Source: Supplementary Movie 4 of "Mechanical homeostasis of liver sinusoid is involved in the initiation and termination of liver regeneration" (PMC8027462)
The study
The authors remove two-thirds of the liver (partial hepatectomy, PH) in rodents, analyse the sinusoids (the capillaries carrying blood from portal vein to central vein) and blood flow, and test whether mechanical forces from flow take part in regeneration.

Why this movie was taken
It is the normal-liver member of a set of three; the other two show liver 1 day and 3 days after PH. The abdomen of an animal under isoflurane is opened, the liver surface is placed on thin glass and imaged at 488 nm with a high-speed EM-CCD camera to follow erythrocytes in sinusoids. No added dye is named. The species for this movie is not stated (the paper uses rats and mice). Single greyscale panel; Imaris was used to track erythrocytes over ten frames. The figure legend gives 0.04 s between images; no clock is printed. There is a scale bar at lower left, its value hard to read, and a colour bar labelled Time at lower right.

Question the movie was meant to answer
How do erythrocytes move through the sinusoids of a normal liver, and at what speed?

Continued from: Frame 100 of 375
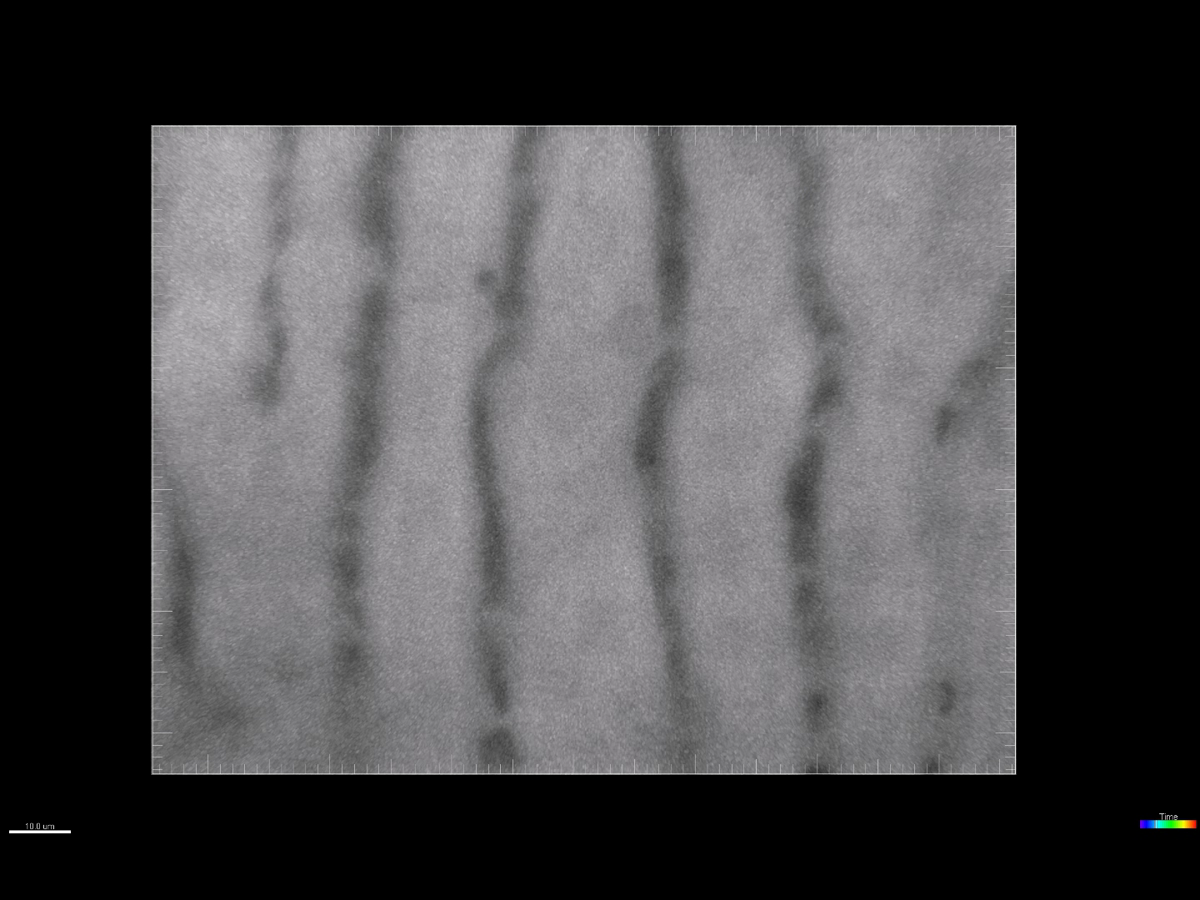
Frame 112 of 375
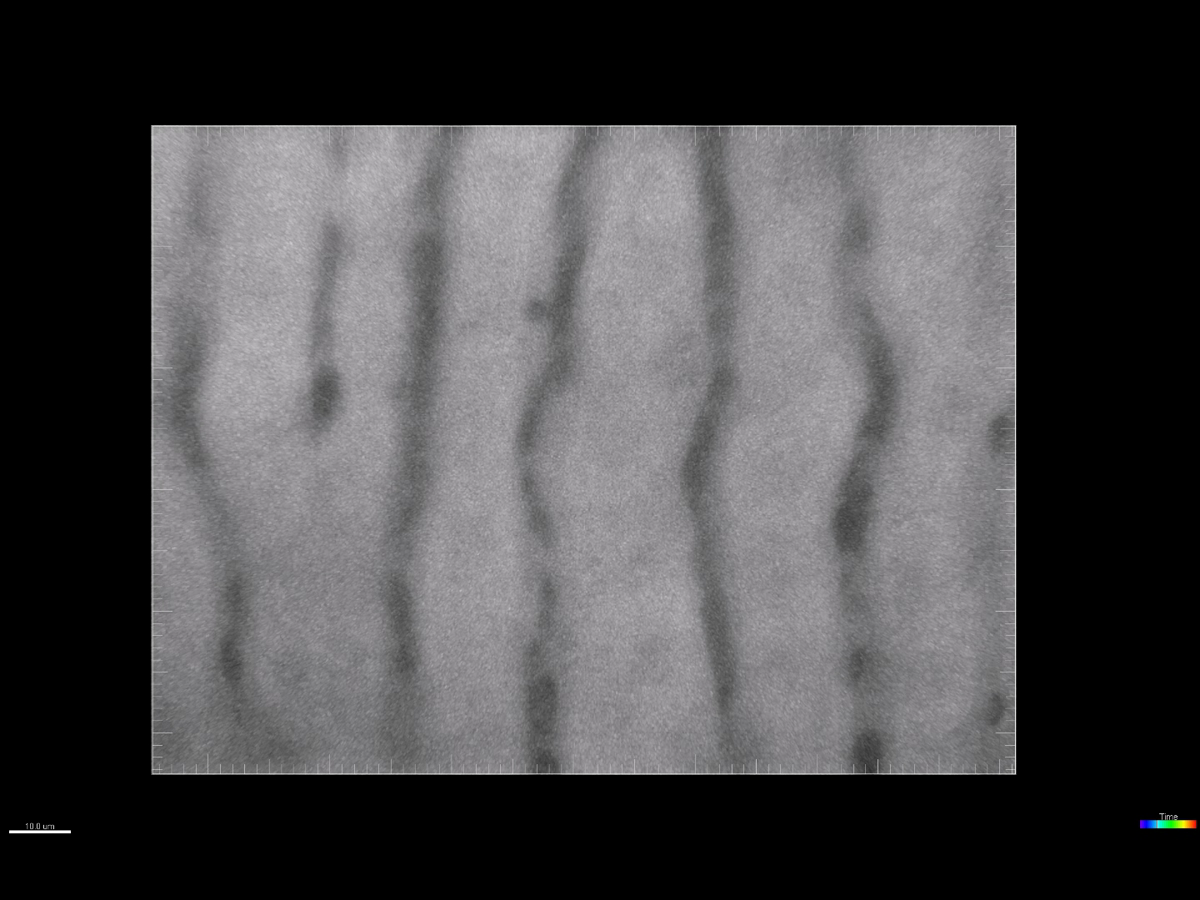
Erythrocytes are coming up into the focal plane at a fixed point in one sinusoid, where the dark column begins abruptly. A dark cell appears at this blunt start, then a train lengthens from it toward the fork end at roughly 240 µm/s while the start itself stays fixed to the tissue. The lumen therefore probably dips out of the imaged plane there rather than ending.

The lobule drifts only about 10 µm in 0.16 s. Against the walls, a plasma gap in the sinusoid next to this one advances at about 80–90 µm/s, whereas a packed train passes the round body at roughly 180–200 µm/s, leaving it in place. Beside the beaded limb, a cell group moves at about 150 µm/s while the single cells behind manage 30–75 µm/s, so the same stretch still gains speed partway along.

The beaded limb slows further, to roughly 10–20 µm/s. This decline has thus outlasted the last breath while nearby vessels stay perfused, which favours a local cause such as raised resistance or a small pressure difference along the limb.

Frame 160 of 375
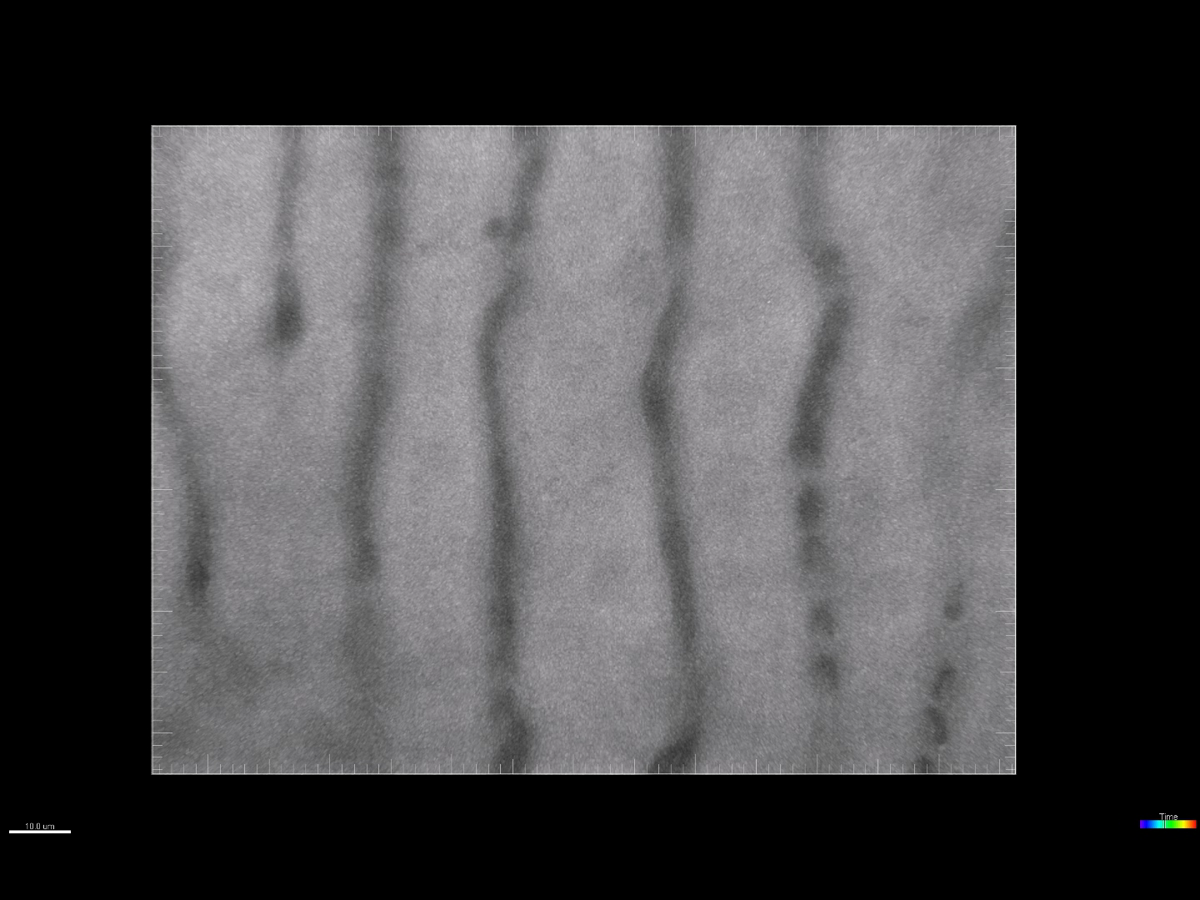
Most sinusoids carry on through another breath, while the beaded limb all but stops. The lobule slides about 24 µm and returns past its starting position within about 0.2 s, roughly 0.6 s after the previous large shift, which fits a breathing rhythm near 100 per minute. After it settles, a single erythrocyte in the beaded limb holds its place against the walls to within about 1 µm for 0.3 s, and the group behind creeps at less than 10 µm/s. The limb has slowed from breath to breath and none has flushed it, which strengthens the case for a lasting local cause.

In the neighbouring vessel, four separate erythrocytes advance together at about 90–100 µm/s with their spacing nearly unchanged. The upstream and downstream reaches now move at similar speeds, so the inflow between them probably contributes less for the moment, and paler plasma follows. Beside the round body, the gapped lower stretch has refilled into a continuous column, so cell supply fluctuates within tenths of a second.

The blunt start repeatedly darkens at the same place in the tissue, probably because erythrocytes there are viewed through an obliquely rising lumen. The round body remains fixed and unidentified.

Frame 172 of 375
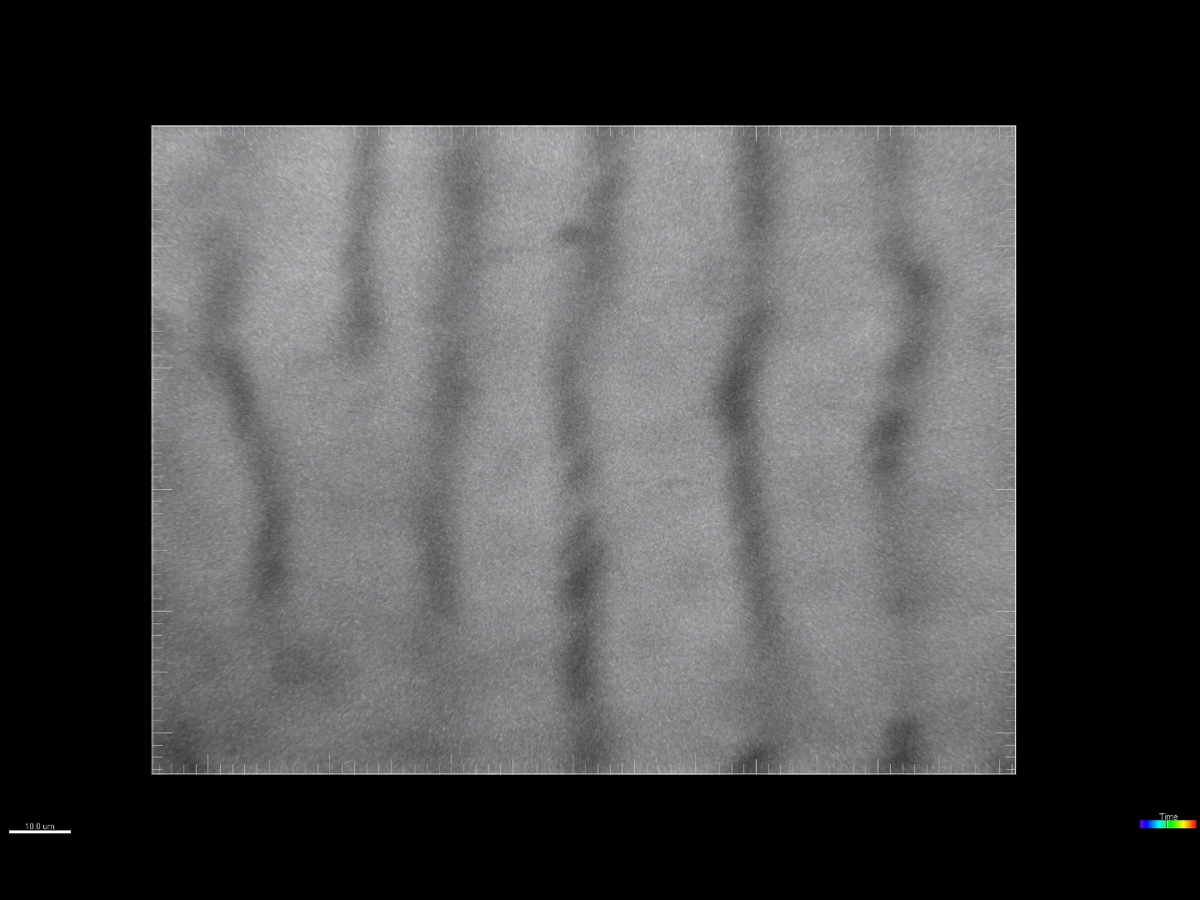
Erythrocytes keep flowing toward the fork end, each sinusoid at its own pace, until another breath probably displaces the lobule: about 9 µm of the 13 µm shift falls between the last two images. Relative to the walls, a plasma gap and the packed train behind it move along the sinusoid with the round body at roughly 180–240 µm/s. In the beaded limb's neighbour, separate cells still advance at about 65–90 µm/s. Plasma and a new erythrocyte group follow, so cell supply stays intermittent even when speed is fairly steady.

The beaded limb remains nearly stagnant: before leaving view, its single cell gains no measurable distance and those behind move only a micrometre or so.

A faint line links the round body with the adjacent sinusoid, which modestly favours a cell lodged in a narrow cross-branch. Another column, beyond the blunt start, also begins at a point fixed to the tissue, so its lumen probably enters the focal plane there too.

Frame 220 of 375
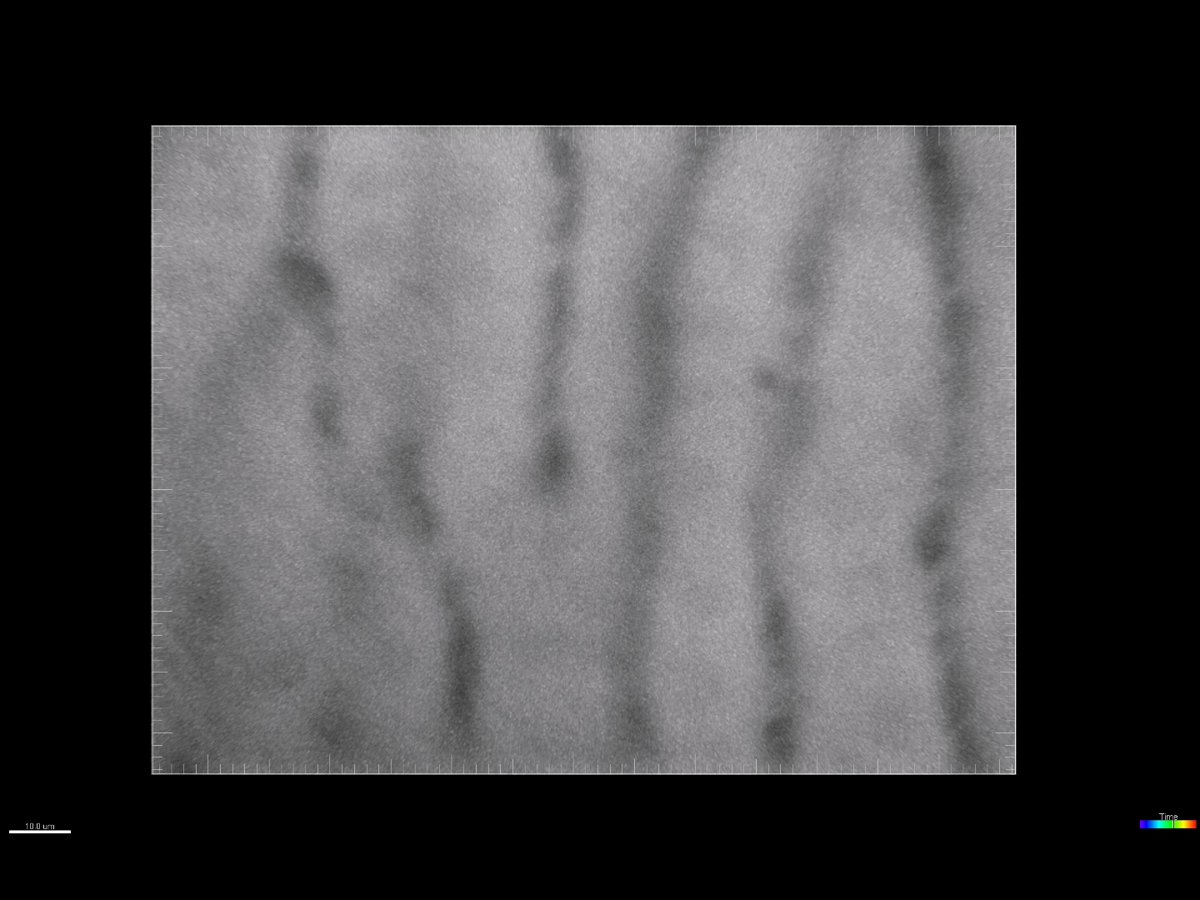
Erythrocytes reach the sinusoid beside the round body through several inlets. A breath carries the lobule about 27 µm and briefly exposes an upstream stretch, where a curved, erythrocyte-filled channel meets this sinusoid. Its cell column at first stops just short, then bridges the gap within about 0.1 s and runs on toward the fork end at roughly 110–140 µm/s, so the channel is a feeder. A single cell also slides down a short spur into the same junction at about 50 µm/s. Such junctions could share out cells unevenly, and farther along this sinusoid cell groups still alternate with plasma.

The same shift returns the beaded limb to view, its cells within about 1 µm of their last places, so the breath has not freed them. The tissue then drifts back and shifts sharply again near the end, about 0.6 s after the previous breath began. That brings in a second fork beyond the blunt start, with a dark junction. A cell in one of its limbs moves away from the junction toward the neighbouring sinusoid at about 35 µm/s, so blood probably divides here and this limb is a cross-link.

The round body, about 3–4 µm wide, still moves only with the wall.

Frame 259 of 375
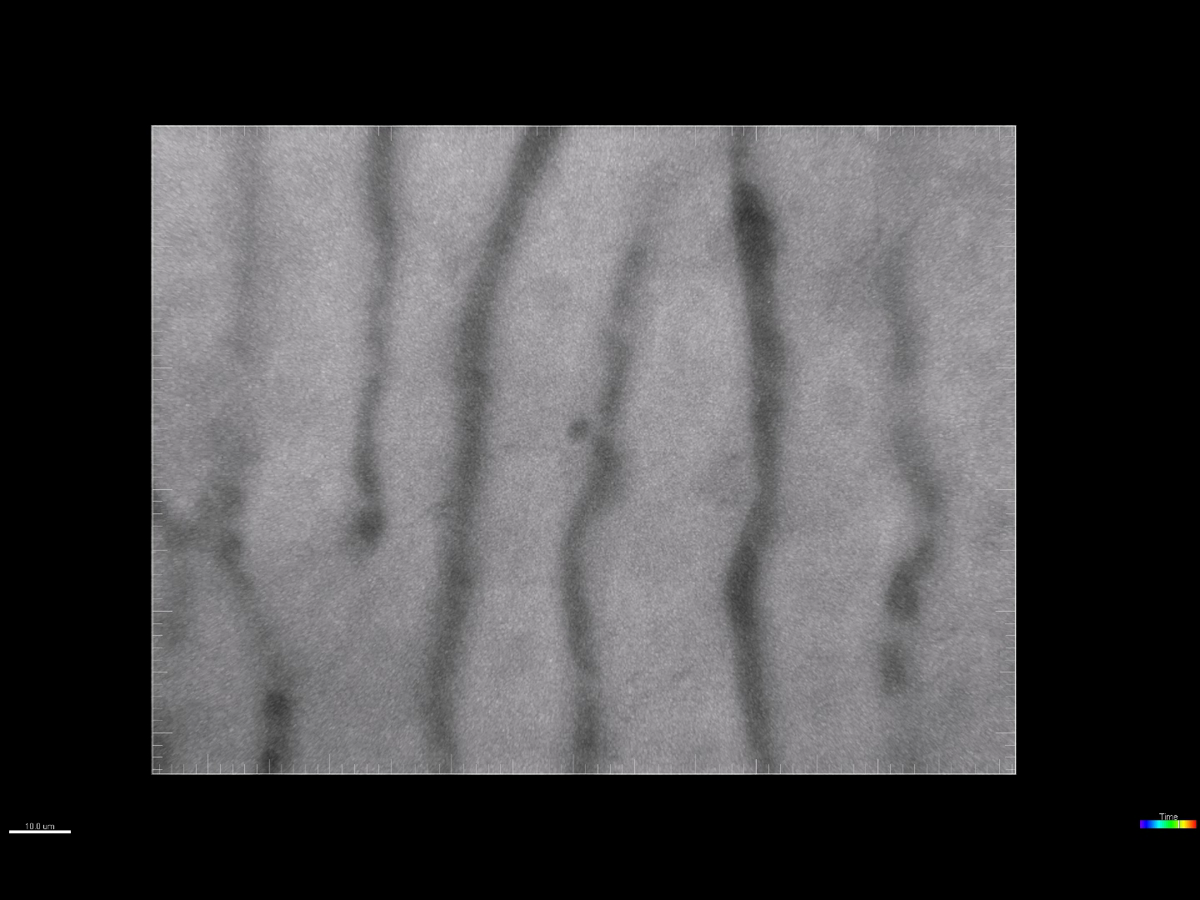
Erythrocyte supply to the sinusoid beside the round body breaks into separate groups, then becomes continuous again. As the lobule completes its breathing shift, moving about 16 µm in the first 0.1 s and then drifting more slowly, separate cells appear in this vessel. Cell groups and plasma gaps pass the round body at roughly 220 µm/s relative to the tissue, and a narrow continuous column replaces them by the end. Upstream branch points probably supply cells unevenly; the refocusing cannot explain gaps that travel.

Beside the second fork, the cross-link now fills with cells and visibly meets the next sinusoid. The cell followed just before moved through it toward that sinusoid, so the link probably adds erythrocytes there, although direction cannot be read from the filled link itself. Above the dark junction a cell moves off toward the fork end at about 60 µm/s. The sinusoids thus form a network that could redistribute blood between parallel paths.

The sharper round body keeps its place, and a thin line runs from it toward the sinusoid on its other side. That fits a cell lodged in a narrow cross-branch, but the line could equally be a hepatocyte border. The kinked sinusoid's dark spots also stay fixed, probably bends or local widening.

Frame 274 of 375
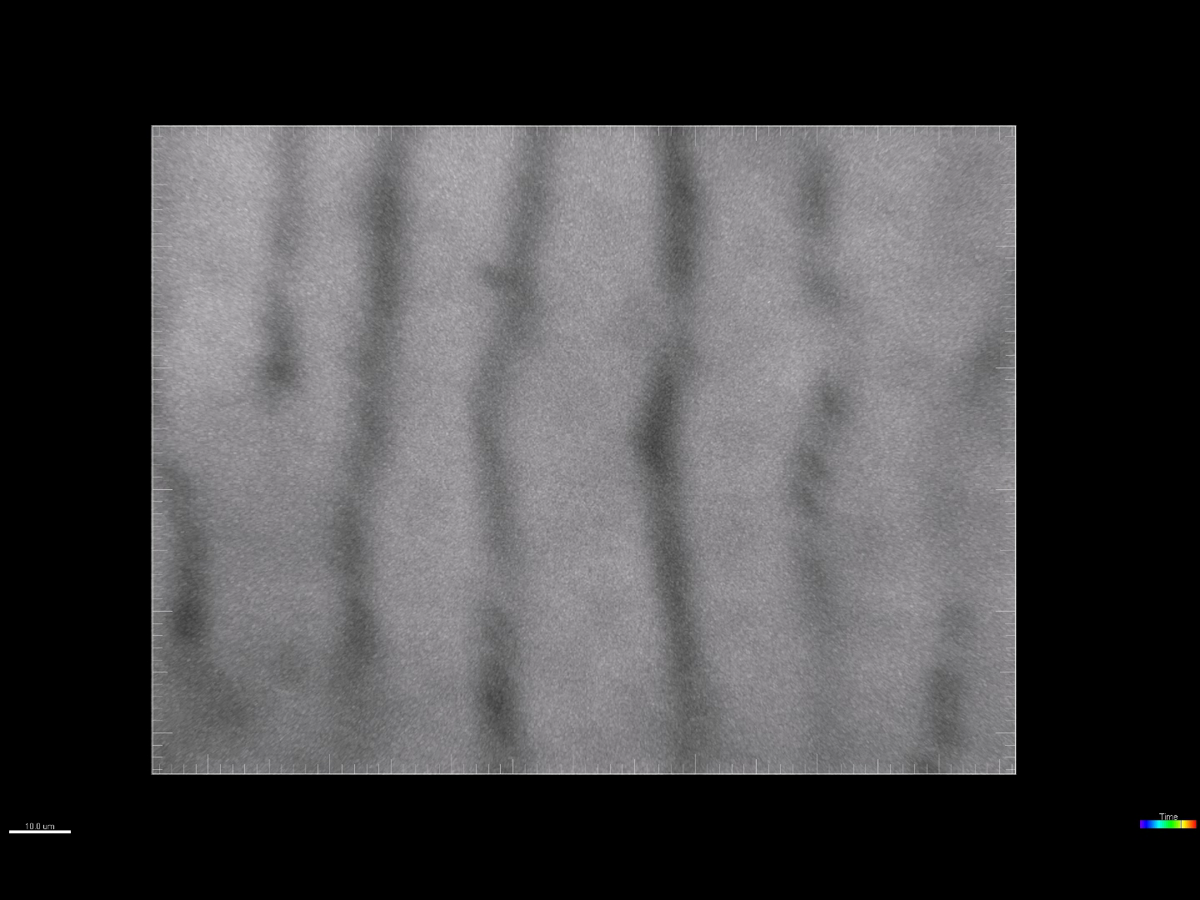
Erythrocytes keep streaming toward the fork end, and some of the fastest flow passes through a sinusoid that looked like an unbroken column. In the kinked sinusoid, a narrow plasma gap advances about 10 µm per image and reaches the bend at roughly 250 µm/s relative to the tissue, so this smooth column was hiding rapid flow. The bend's darkening thins as the gap arrives and later returns at the same wall position, which favours a wider or oblique lumen that fills with cells over a stuck cell. In the outermost vessel, two cell groups advance together at about 170 µm/s.

The lobule then blurs and slides about 30 µm within 0.08 s, about 0.7 s after the last breath began. Refocused, several vessels show separated cell groups, but tissue motion prevents reliable speeds. The round body now looks like a short stub joined to its sinusoid, though the changed focus could produce that join.

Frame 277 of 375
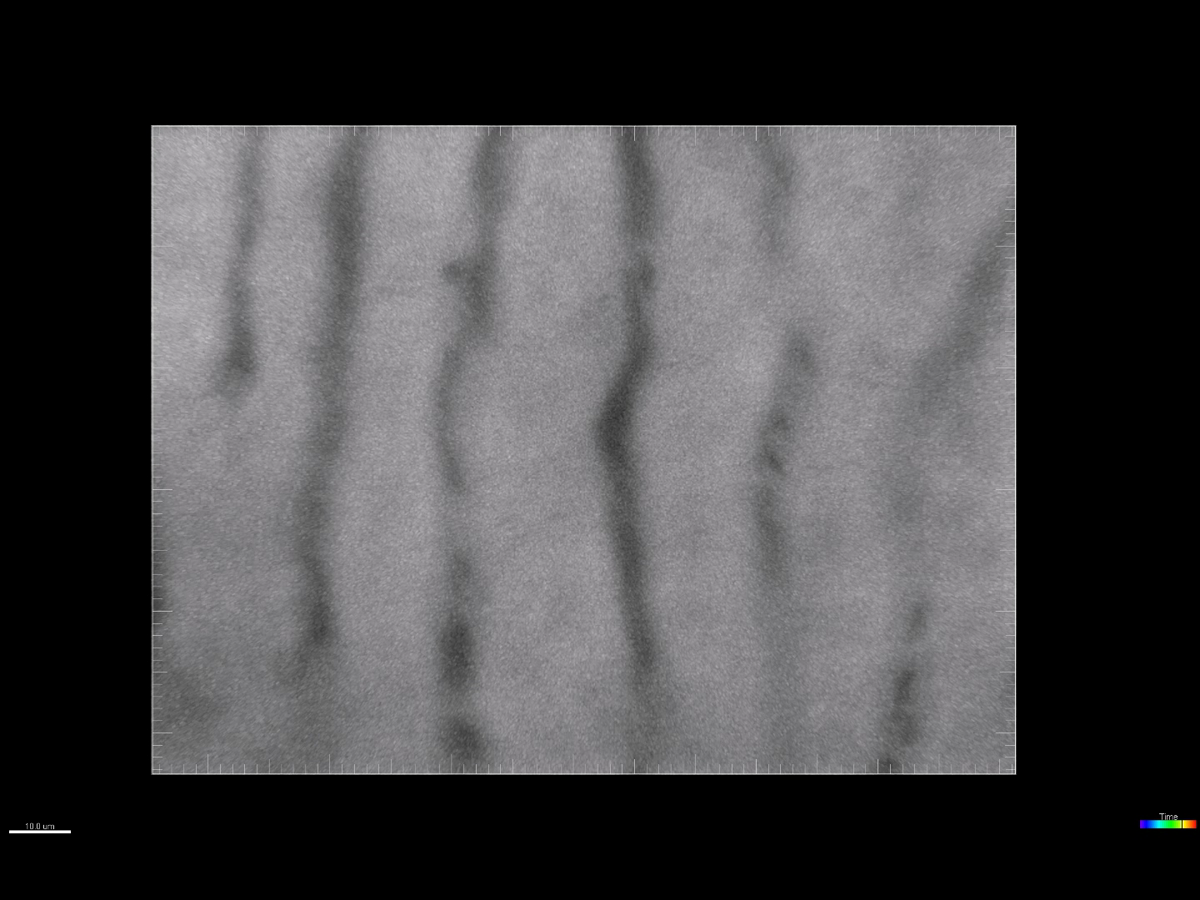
Erythrocytes keep streaming toward the fork end while the lobule slides only about 6 µm between these two images, 0.04 s apart, probably the last part of the breathing shift, and comes back into focus. In the kinked sinusoid a plasma gap travels about 10 µm past the wall, roughly 250 µm/s. The train behind it seems to gain on the one ahead, although sharper focus may exaggerate that. This agrees with the earlier fast estimate, and the bend stays dark while refilled with cells.

Beside the round body, cell groups and the gap ahead of them advance at roughly 200 µm/s, and the vessel beyond the kinked one carries groups at about 170 µm/s. Near the oblique vessel, however, a short chain of cells simply follows the tissue. It lies along the course of the beaded limb, in the same reach upstream of the bend, so this is that limb coming back into view. Its cells sit about 4 µm farther along than when last seen, if they are the same ones.

The round body again looks like a stub on its sinusoid, with a faint line beyond it.

